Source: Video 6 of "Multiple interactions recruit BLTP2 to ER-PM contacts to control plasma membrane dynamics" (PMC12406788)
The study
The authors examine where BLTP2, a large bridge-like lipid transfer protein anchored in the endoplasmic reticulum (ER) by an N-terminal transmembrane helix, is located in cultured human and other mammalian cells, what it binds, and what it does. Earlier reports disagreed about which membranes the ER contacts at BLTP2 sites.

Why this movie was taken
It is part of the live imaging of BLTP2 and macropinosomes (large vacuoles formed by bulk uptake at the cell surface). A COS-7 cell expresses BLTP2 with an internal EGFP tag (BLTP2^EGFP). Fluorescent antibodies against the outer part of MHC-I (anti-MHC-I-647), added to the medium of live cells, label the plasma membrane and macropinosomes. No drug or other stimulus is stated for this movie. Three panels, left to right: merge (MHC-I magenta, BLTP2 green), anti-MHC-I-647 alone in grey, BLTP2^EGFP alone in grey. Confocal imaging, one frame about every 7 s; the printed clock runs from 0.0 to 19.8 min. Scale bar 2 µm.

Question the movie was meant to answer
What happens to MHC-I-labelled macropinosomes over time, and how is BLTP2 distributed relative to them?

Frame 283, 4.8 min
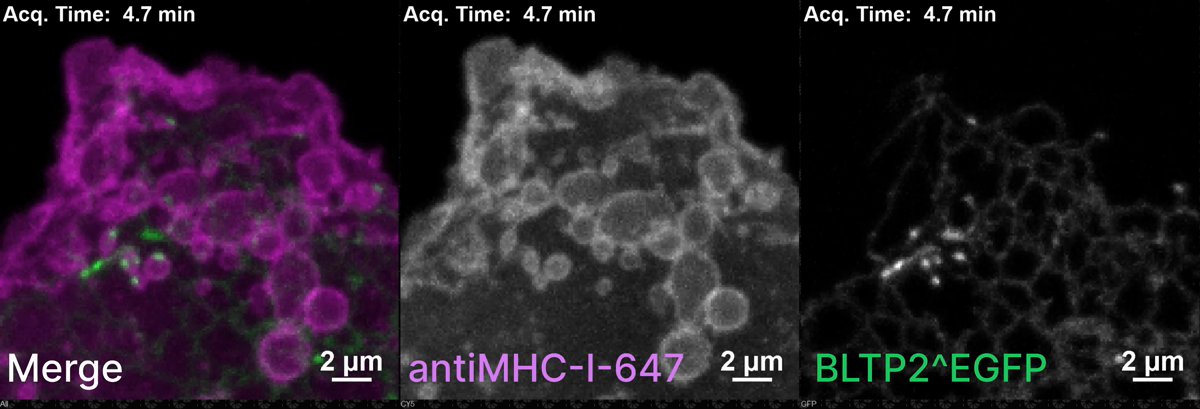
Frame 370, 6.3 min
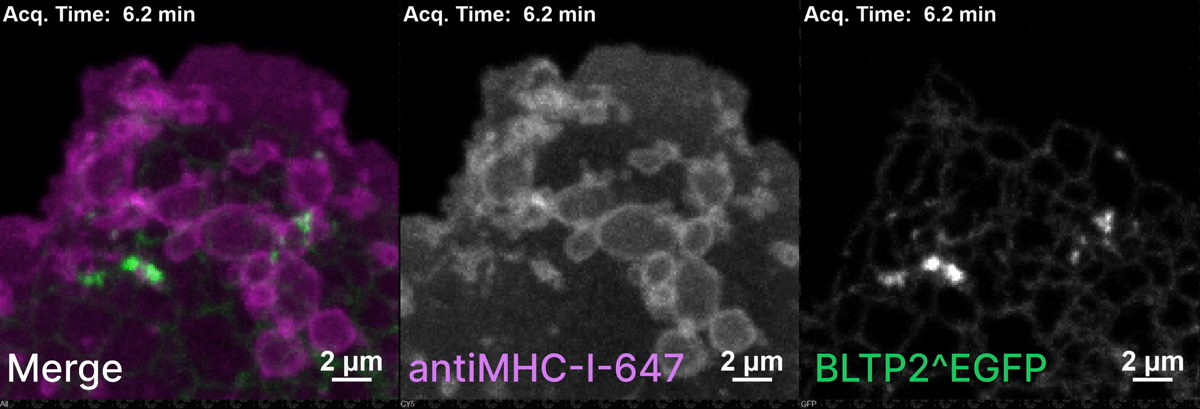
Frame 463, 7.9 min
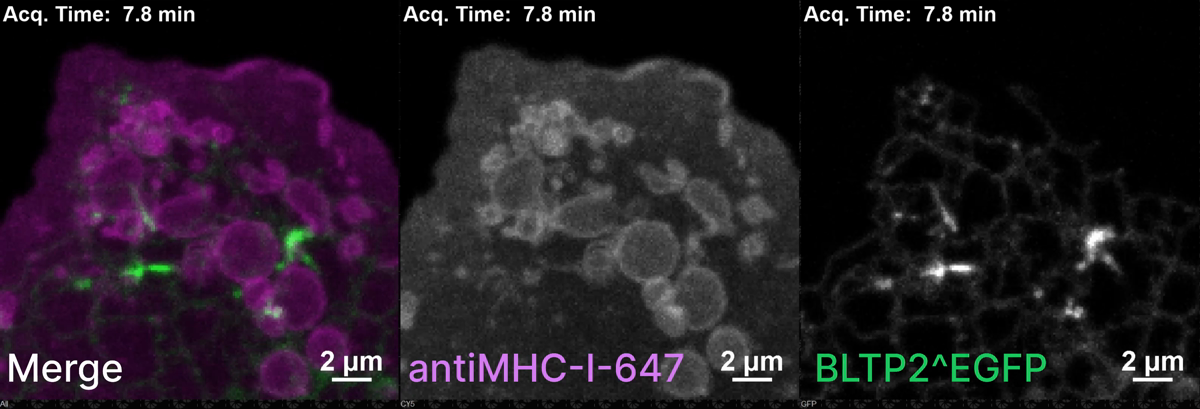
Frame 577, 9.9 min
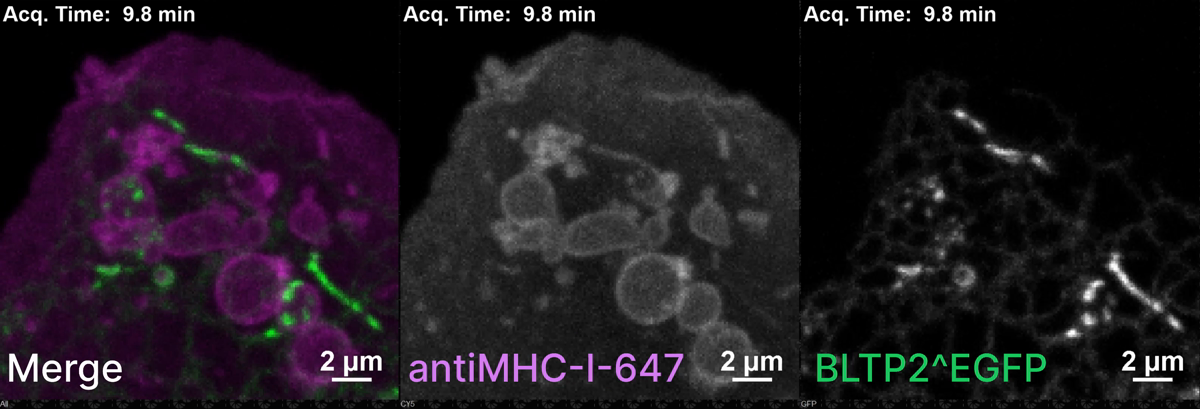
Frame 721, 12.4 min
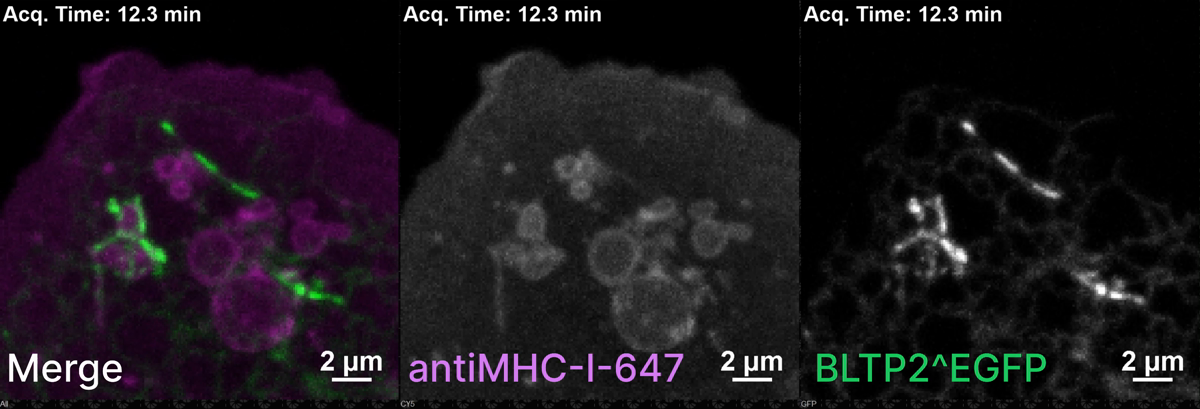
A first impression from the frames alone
A BLTP2 rod shortens onto a bare macropinosome just before spots appear on that macropinosome. Seen: around 7.8 min a thin rod carrying BLTP2 and MHC-I lies between two bare crowded vacuoles. By 8.9 min it is shorter and within the projected outline of the round vacuole. By 9.4 to 9.8 min it is a bright dot there, and many fainter BLTP2 spots then appear over the same vacuole, lining up on its rim by 10.5 min. The notes describe the rod and the coating separately. Inference: an already collapsed remnant, perhaps continuous with the plasma membrane, may fuse with or retract into the next macropinosome and pass on surface lipids such as PI(4,5)P2. This would be sequential (compound) fusion, and it would help explain why competence appears vacuole by vacuole. The rod could instead simply pass above the vacuole.

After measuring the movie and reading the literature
Shrinking rod overlaps a vacuole before its coating
In one event, a shrinking rod rich in the lipid transfer protein BLTP2 overlaps an internal vacuole shortly before BLTP2 spots appear on that vacuole, but the rod moves independently of it and rod contact is neither needed nor enough for coating in the few other vacuoles examined.

The decisive tests, depth, surface dye and a PI(4,5)P2 sensor on this event, cannot be run on this movie. What follows is one event, set against three other coated vacuoles and one uncoated one.

Most of what the first reader saw is there. From 7.6 to 8.0 min a BLTP2-rich rod grows from an MHC-I-bright knot between a round macropinosome and its elongated neighbour. It shortens from 2.5 to 1.4 µm by 9.2 min, when it lies wholly within the round vacuole's outline, and becomes a dot by about 9.8 min. BLTP2 spots appear over that vacuole at 9.6-9.8 min and become a partial rim coat by about 11 min.

The details weaken the proposed cause. The rod's upper end already overlaps the outline at 8.0 min, and the vacuole drifts half a micron towards the rod. MHC-I contrast on the rod is gone by 9.4 min. From 9.2 to 10.7 min the vacuole moves 14 pixels down while the remnant moves 4 pixels up; one new spot follows the vacuole, another only partly. The first four spots are no nearer the rod than random points, a test with little power.

Comparison vacuoles are mixed. Of four coated vacuoles, two had rod contact in the preceding two minutes and two did not: the elongated neighbour, whose nearest rod was 1.75 µm away, and the isolated vacuole of Video 5. Of four rod-touched vacuoles, two were coated promptly; one was touched only briefly, and a large one was abutted for at least 2.5 min without a general coat. So contact is neither necessary nor sufficient here, but it could still contribute. Against my reading, the remnant finally joins the rim coat, and I failed to measure the chance rate of contact.

None of three other movies shows the sequence. Video 7's rod comes from the vacuole itself. Video 8 is a poor test, because the dye had hardly arrived when BLTP2 touched the vacuole; later, dye and sensor rise while a surface-labelled V-shaped structure lies against it, a weak lead for fusion with surface-continuous membrane.

The source paper reports the spots, collapse and tubules, and Fig. S5 A appears to show this cell. In what I read it does not discuss one remnant acting on another vacuole. I judge two documented events crossing in projection about 65% likely, shared local cause 18%, compound fusion 12%.

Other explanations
1. Sequential (compound) fusion of a PM-continuous rod with the macropinosome, about 0.12. For: order of events in A and C (2 of 4 coatings); remnant joins A's coat. Against: B and the Video 5 vacuole coated without rod contact; D contacted without general coating; opposite motion. It could still be one of several routes.
2. Shared cause, about 0.18: neighbours near the same patch of PM collapse one after another without fusing with each other. For: the lobe just below A gains spots at about frames 521-585, and C lies among collapsing neighbours. Against: B, also adjacent, waits about 3 min longer. Untested.
3. The rod is an extension of A itself, about 0.05. For: its upper end overlaps A from the start. Against: BLTP2-bright while A is bare, and moves separately.
4. Display or acquisition artefact: negligible. Video frames are repeated and MHC-I fades, but the rod and spots persist through many distinct images.

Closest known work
PMC12406788 (source; opened) is nearest: same movie, same spots, shrinkage and BLTP2 tubules. What is left over is only the pairing in time and projection of one remnant with one neighbouring vacuole, with cause untested. 
PMC11795275 (opened, passages): defines sequential compound exocytosis, vesicles fusing with others already fused with the PM; same idea, insulin granules, not macropinosomes. 
PMC8203412 (opened, passages): Rab10 tubules from unclosed, surface-continuous macropinocytic cups in macrophages; similar shapes, opposite direction, no passing of identity to another vacuole in the passages read. 
PMC11839039 (preprint of the source; abstract opening only): same general claim. 
PMC5681557 (abstract opening only): Rab5-dependent granule-granule fusion in mast cells; different organelle. 
Seven limited searches returned no paper on compound fusion of recycling macropinosomes.

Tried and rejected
Chance rate of rod contact by automatic vacuole detection: only 3 vacuoles found in 14 images, so no conclusion. 
Video 8 as a test of 'BLTP2 contact without fusion': withdrawn. The BLTP2 spot touches the vacuole at about 7.7-8.8 min, when the dye was barely present (frame median 0-2) and the vacuole was still PI(4,5)P2-positive. 
Four first spots are too few for a spatial test. Circle fits carry 1-2 px error and were not used after frame 650; automatic rod length before 463 and after about 600 merges with other spots. 
Vacuole E gains spots near frame 809, but its full rod-distance series was cut off in the output, so it is not counted.

